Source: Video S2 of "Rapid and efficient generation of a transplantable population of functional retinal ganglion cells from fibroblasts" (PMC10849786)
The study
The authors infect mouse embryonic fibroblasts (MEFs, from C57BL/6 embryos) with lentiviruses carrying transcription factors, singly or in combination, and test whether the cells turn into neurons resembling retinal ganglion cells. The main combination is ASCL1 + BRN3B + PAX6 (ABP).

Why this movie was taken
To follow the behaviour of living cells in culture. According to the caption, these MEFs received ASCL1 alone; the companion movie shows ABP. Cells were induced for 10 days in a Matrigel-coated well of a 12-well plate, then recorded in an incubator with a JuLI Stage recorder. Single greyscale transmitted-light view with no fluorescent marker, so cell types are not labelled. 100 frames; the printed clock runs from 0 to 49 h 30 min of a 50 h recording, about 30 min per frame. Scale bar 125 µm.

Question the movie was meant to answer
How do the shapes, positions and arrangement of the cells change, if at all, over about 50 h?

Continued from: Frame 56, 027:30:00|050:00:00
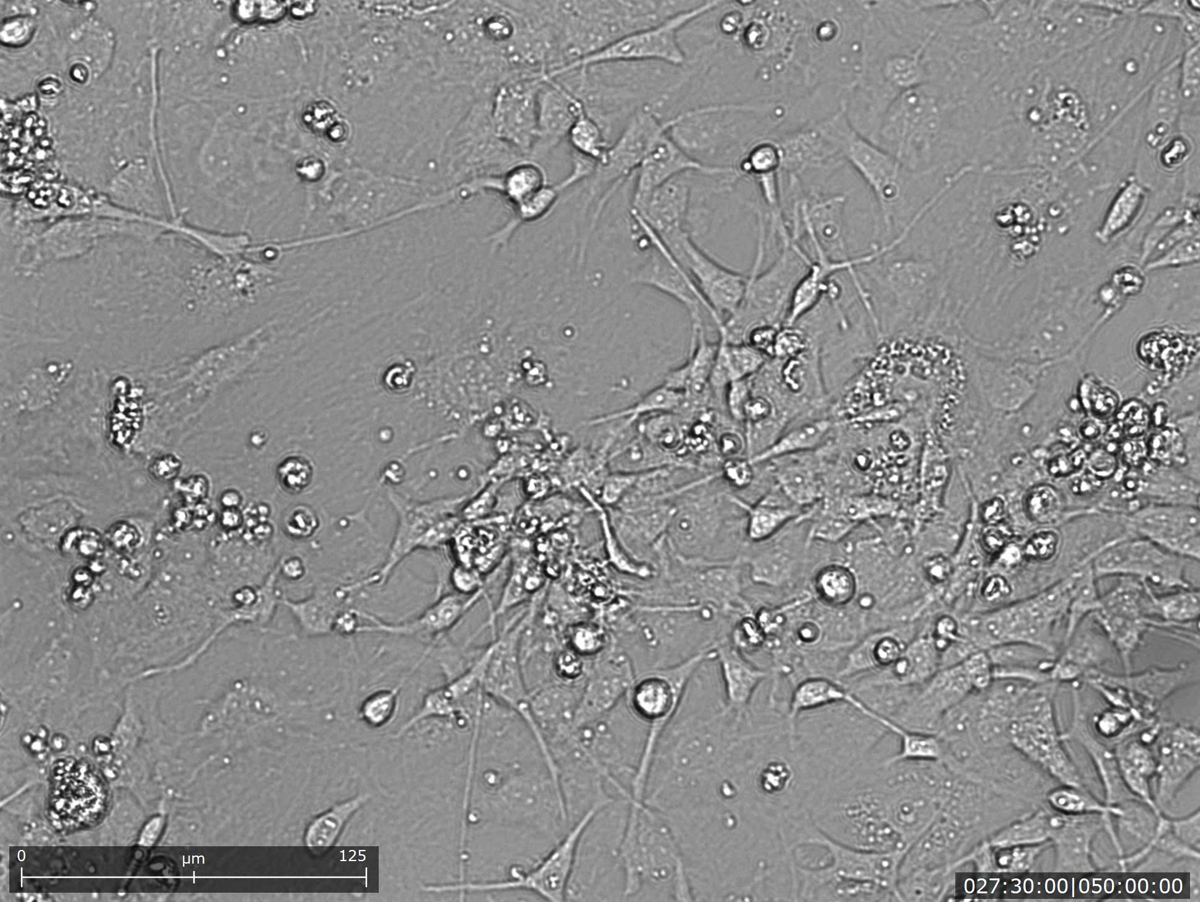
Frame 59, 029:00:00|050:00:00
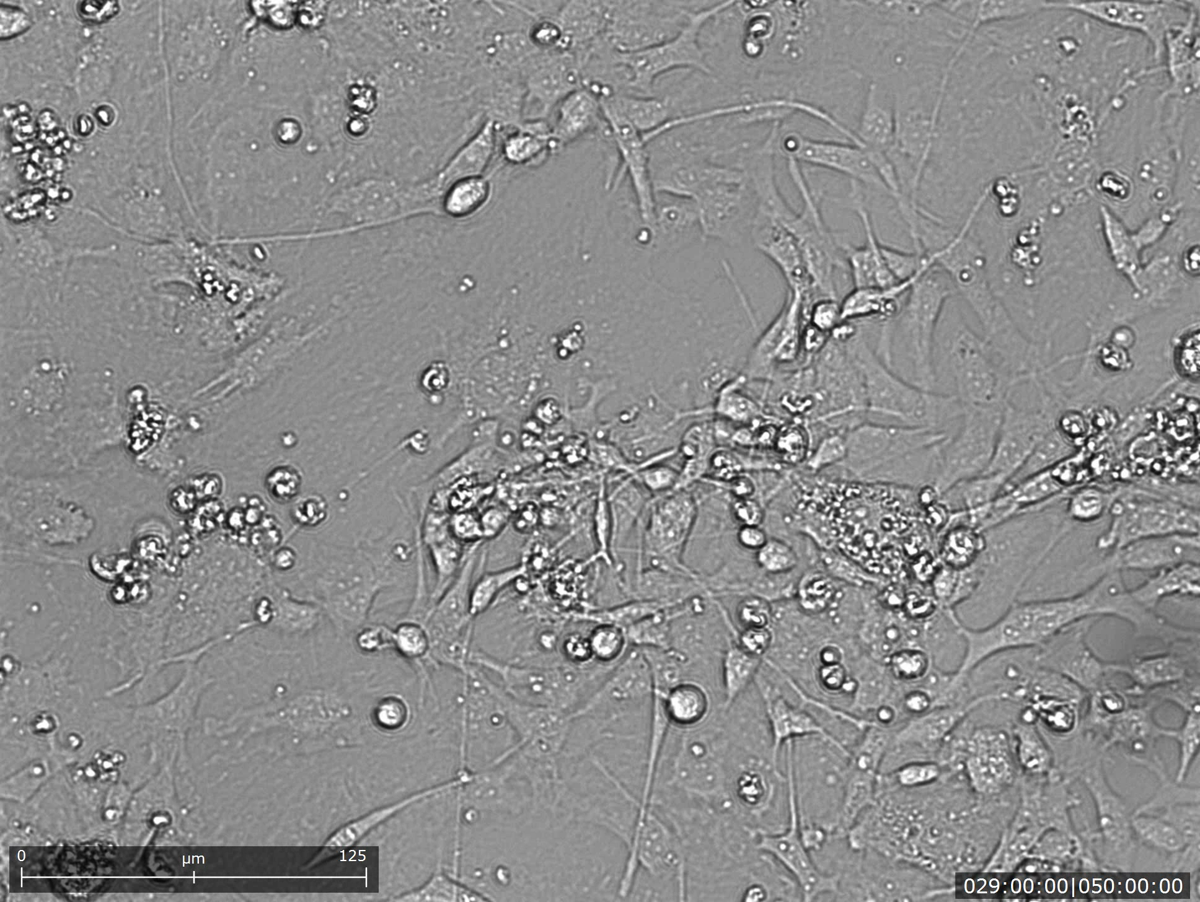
The cells keep converting tension into movement, and the giant granular cell leaves its pause. It condenses by 28:00, then moves about 40 µm toward a clump of rounded bodies that is itself displaced toward it. They meet by 28:30, and by 29:00 the giant is a tapered, oblique body with the clump at its tip and a stretched strand running on to the cord near the right edge. That cord re-forms along elongated cells, supporting tension as what aligns it. The giant's granules mix again, so their earlier separation was temporary. Contact alone does not show that it is engulfing the bodies.

Above the centre, a spindle bridging two groups is lost after 28:30, probably by retraction, and the gap opens; nearby, one curved process reaches roughly 80 µm. A bright oval cell now sits about 20 µm farther along the persistent left-hand strand, though close neighbours make its identity uncertain. The isolated oval cell below rounds up by 28:00 and stays spherical, without visible division.

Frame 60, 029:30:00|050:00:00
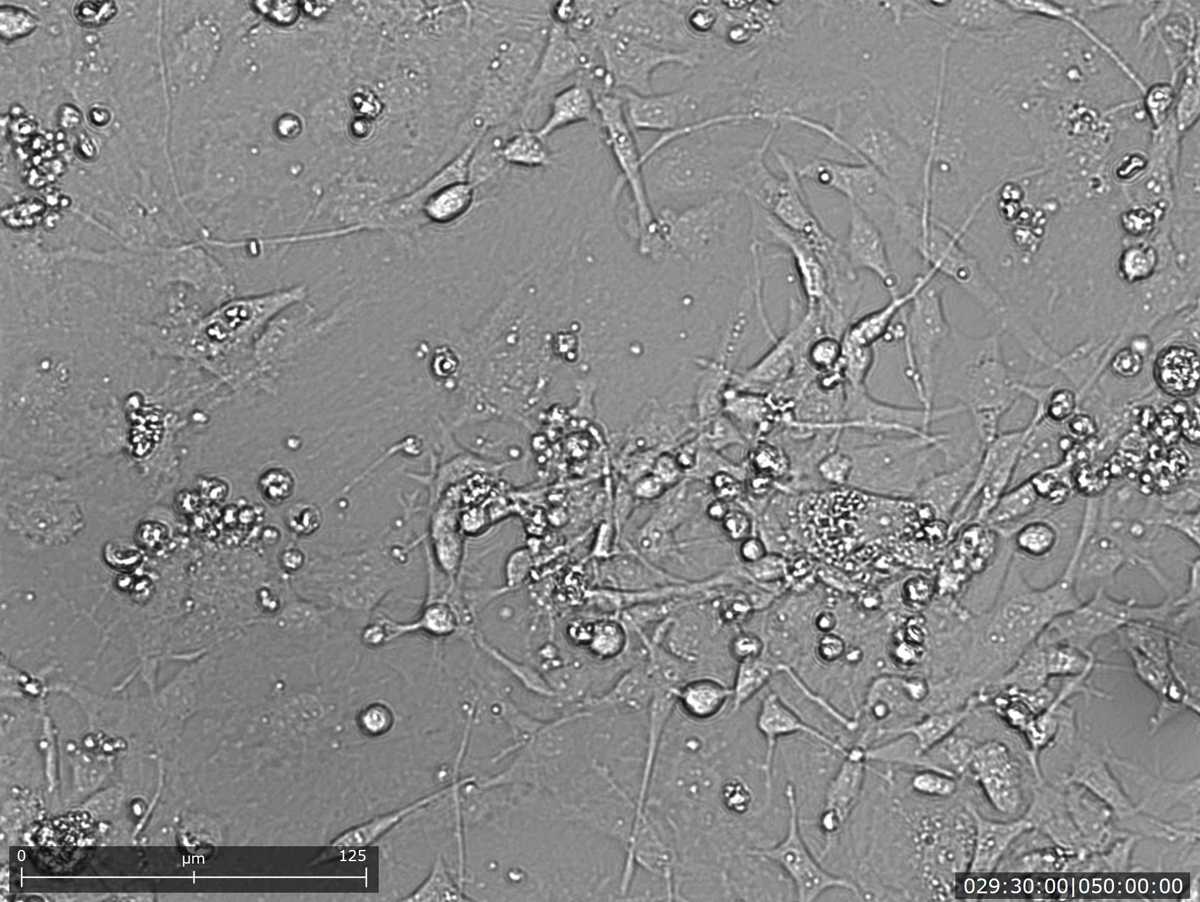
The cells keep adjusting their anchorage, with some attachments loaded while others fail. At the left, the branched cell's long process, some 60 µm of it, is gone within this half hour, leaving short, thin stubs, while the refractile body at its end hardly moves. Retraction after lost adhesion is likely, though flattening could also hide it. Nearby, a joined pair of round bodies is drawn from about 14 to 23 µm apart. The larger turns angular and gains a link to the cell cluster above, which suggests it is pulled by, or pulling on, attached neighbours. The isolated sphere below stays round.

Above, a ragged, granular cell narrows into a tapered body and leaves the left-hand strand's end. The strand persists and the oval cell edges only 5–10 µm further along it.

Right of centre, processes converge on a new knot. The giant stays near the rounded clump and turns more horizontal, its granules gathering away from the contact, which gives no support for engulfment.

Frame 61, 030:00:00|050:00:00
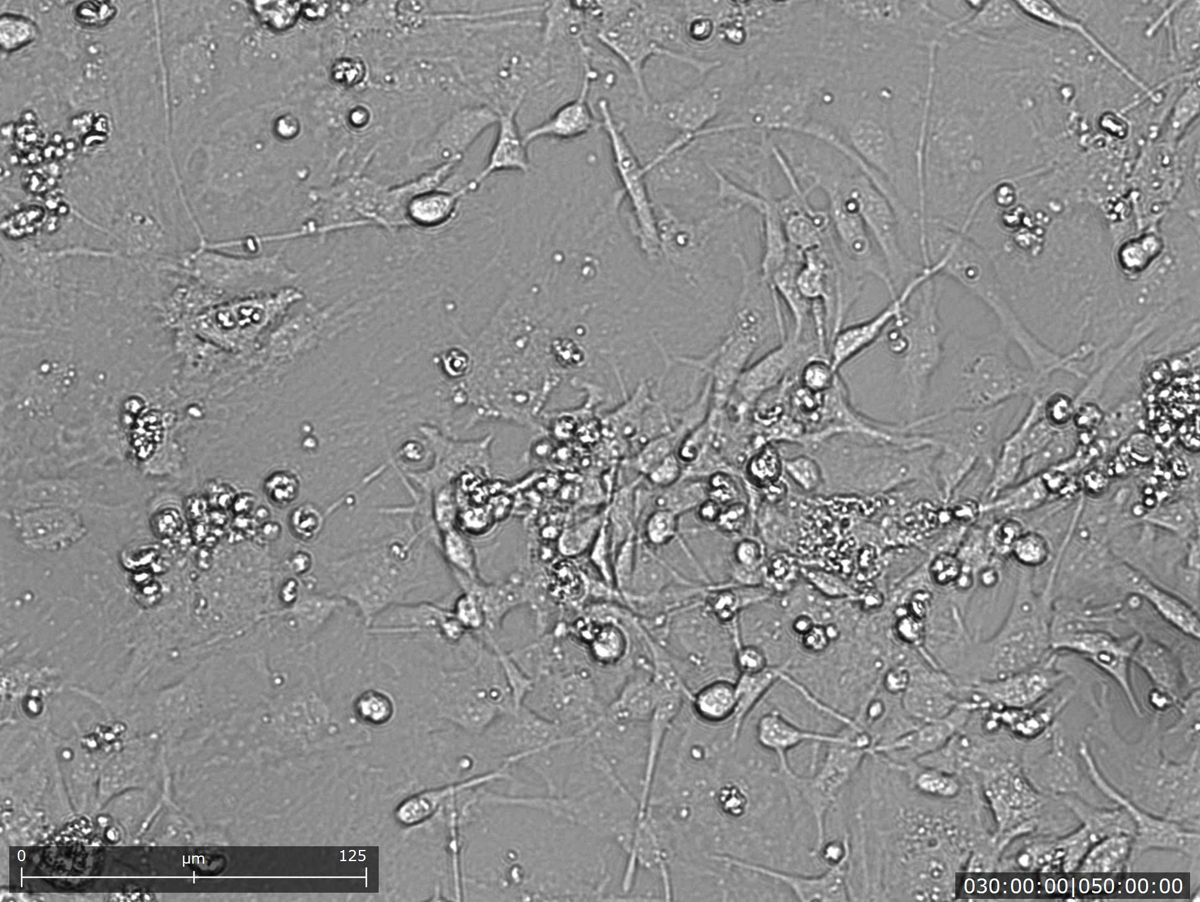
The cells release some anchors and rebuild others, so tension that separated bodies in one half hour draws them together in the next. The joined pair left of centre collapses from about 23 to 8 µm apart, mainly because the smaller body travels almost 30 µm toward the larger one. Thin strands remain on its outer side, beneath a faint, concave-edged sheet. Lost adhesion and recoil of a loaded link would explain this; the bodies may be riding on a spread cell. The isolated sphere nearby stays round.

Below, a long spindle apparently withdraws its rear and gathers into an oval about 20 µm farther along, keeping its front process, as a crawling cell would. The granular cell that had tapered spreads a ragged lamella again, so its narrowing was brief. On the left-hand strand, the oval cell edges another 5–8 µm along, now linked to a triangular neighbour.

The giant flattens horizontally and its granules disperse, while the adjoining rounded clump loosens into separate bodies, further weakening the case for engulfment.

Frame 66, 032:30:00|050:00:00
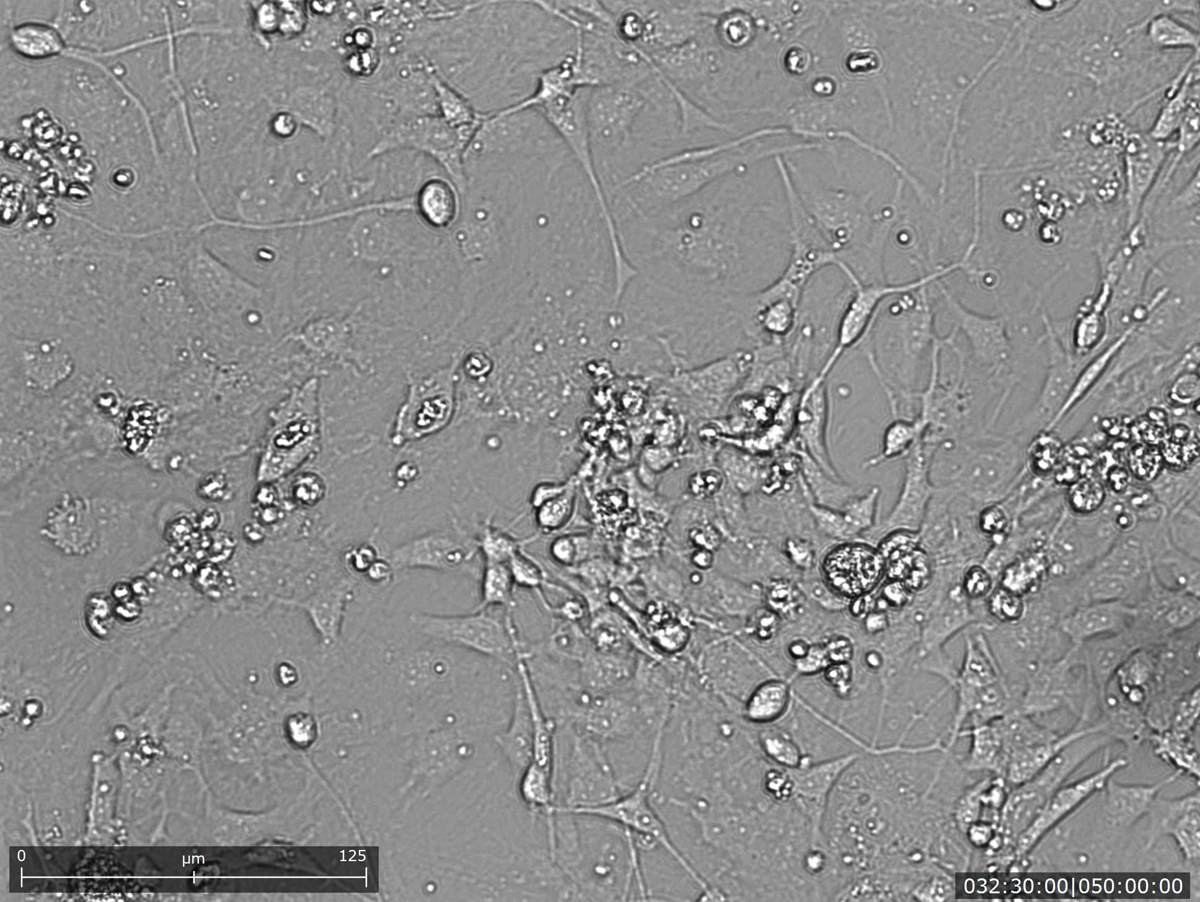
The giant granular cell gives up its spread form abruptly, as expected when a cell loses adhesion and its actomyosin cortex contracts. It is still a sheet about 75 µm wide at 30:00, and its granules part into two lobes by 31:00. By 31:30 the sheet is replaced by a granule-packed sphere, about 22 µm across by 32:30, joined to smaller rounded bodies that shift around it. These could be its second lobe or the neighbouring clump, so this is not evidence of division; reversible detachment and early death both remain possible.

The isolated sphere left of centre drifts about 25 µm and becomes angular beside a thin strand of roughly 40 µm. The strand may be its own attachment or a neighbour's process, so neither attachment nor life is shown. Nearby, another granular body that is round at 31:30 apparently spreads a ragged skirt by 32:00 and crawls off, a sign that rounding can be reversed here.

The ragged granular cell moves some 30 µm in the first half hour, stretches to about 80 µm, then halves its length after 32:00, a crawl-and-retract cycle. The left-hand strand persists while its oval cell stays put, so a lasting process need not go with movement.

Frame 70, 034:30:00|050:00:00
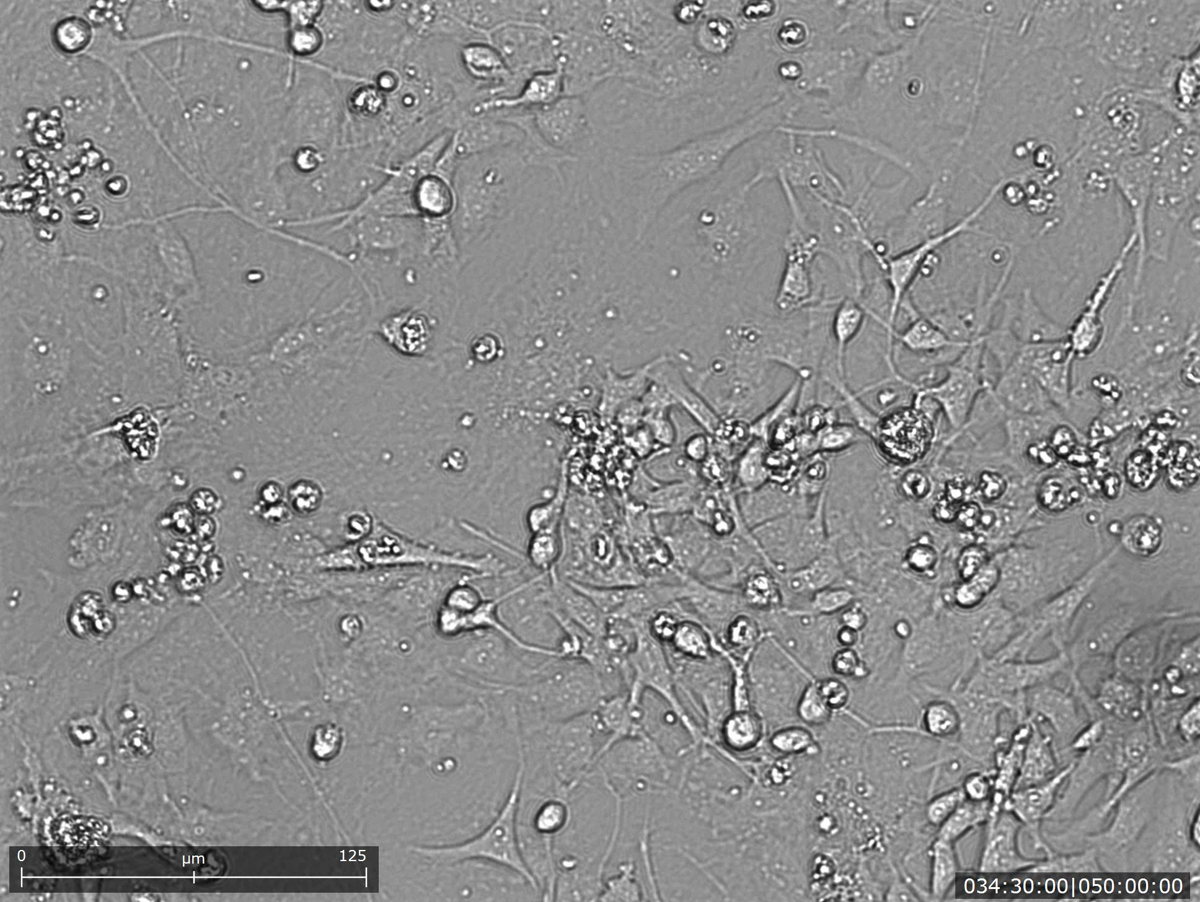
The cells keep shortening, rounding and being towed without building lasting architecture. The giant granular cell stays a sphere yet shifts about 50 µm toward the group above, leaving behind the lobe beside it, which loosens into separate rounded bodies. That favours neighbouring clump over second lobe. By 34:00 it touches processes from neighbouring cells, so attached cells may be pulling it; movement alone does not show that it is alive.

Above the centre, a branched cell loses a process of roughly 75 µm within the first half hour, most simply by retraction after adhesion failed. Left of centre, a vacuolated cell, apparently the ragged granular cell followed before, crawls some 50 µm and then draws out into a long spindle, so the same cell can pass from ragged sheet to elongated, neuron-like outline within an hour or so.

Below centre, an oval cell rounds up and sits against a smooth neighbour at 33:30, then separates. Its size hardly changes, so division is not supported; by 34:30 a thick forked process joins it. The isolated cell left of centre is an oval beside a strand that runs past both its ends, so the strand probably belongs to another cell.

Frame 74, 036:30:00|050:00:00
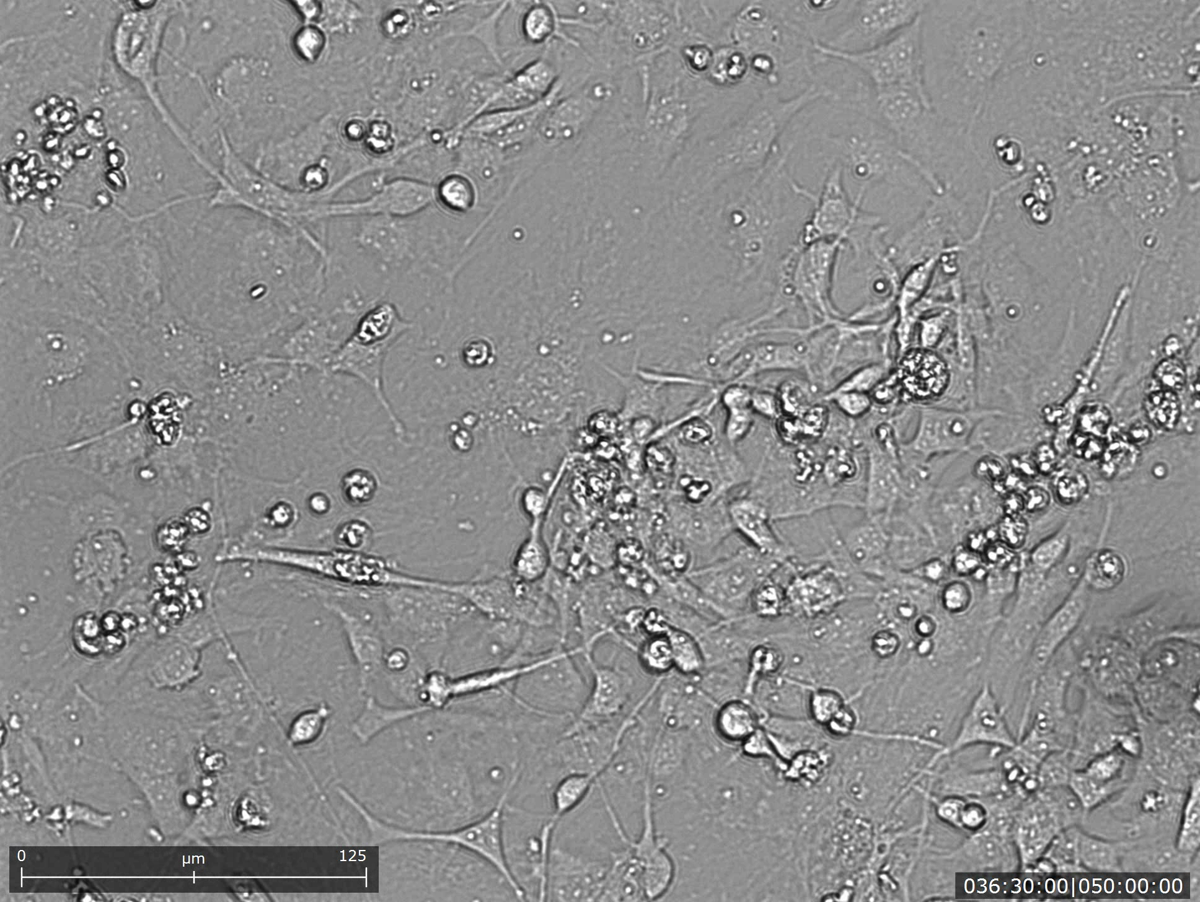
Rounding proves reversible for some cells, which rebuild adhesions and spread again. Right of the lower centre, a smooth sphere tethered by a thin strand starts flattening by 35:00 and becomes a thin triangular cell by 36:30, still attached to the strand. In the upper left corner, another smooth rounded cell flattens by 35:30 into a broad, pale body. It already carries a long process, apparently its own, of more than 100 µm at 34:30, and its body moves roughly 20 µm along it. Both fit live cells renewing integrin contacts and actin-driven spreading, so at least some smooth rounded bodies are neither dying nor dividing, and a rounded body can keep a long process. The upper-left cell is neuron-like in outline, but a bipolar fibroblast could look the same.

The giant stays spherical. It meets the rounded clump at 35:00, then shifts about 25 µm away between 35:30 and 36:00, when a tapered stalk joins it to a forked process. The stalk is gone by 36:30. This supports towing, though the stalk may belong to a neighbour. The clump meanwhile joins a re-formed oblique cord.

The vacuolated spindle extends its outer end about 35 µm, mostly by 35:30, then holds; its granules shift only about 10 µm, so here protrusion outpaces body movement.

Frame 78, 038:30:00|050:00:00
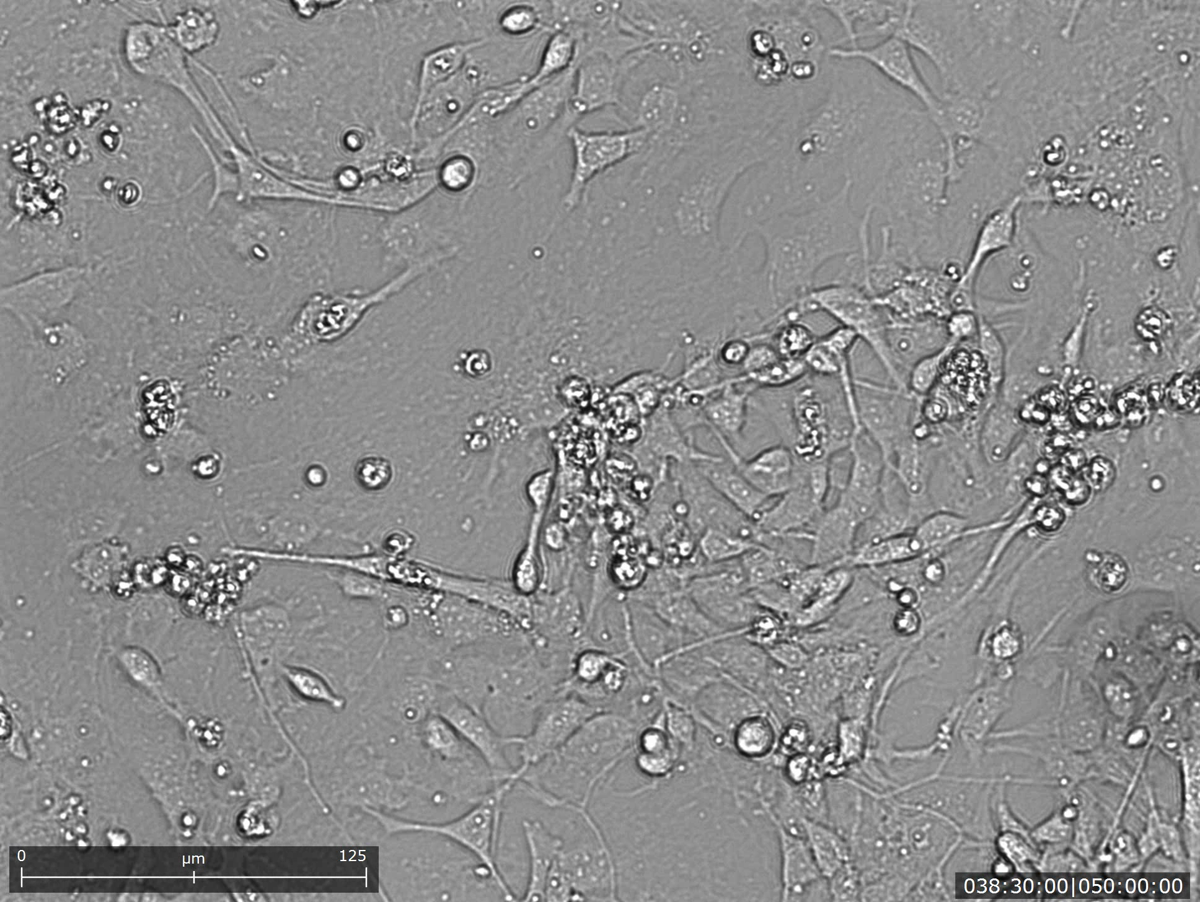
The giant granular cell seems to be recovering from its rounded state. It stays spherical until 37:30, drifting about 13 µm, then by 38:00 loses its smooth outline. Its granules gather toward one end and a pale, ridged skirt appears beneath them, probably cytoplasm spreading on renewed adhesions. An underlying neighbour could contribute to the skirt, but early death now looks less likely.

Contractile traction compacts the rounded bodies at both sides. Near the right edge, the cord's lower end is pulled up some 25 µm by 37:00, leaving stretched cells trailing below; by 38:30 a spindle right of centre connects to it by a long process. At the left, scattered bodies gather by 37:30 and align beside the vacuolated spindle's tip, which holds while its granules shift about 17 µm inward.

Above the giant, an apparently single teardrop cell leaves the group as adjoining cells withdraw toward the centre. Both directions fit crawling and retraction, not maturation into a stable network.

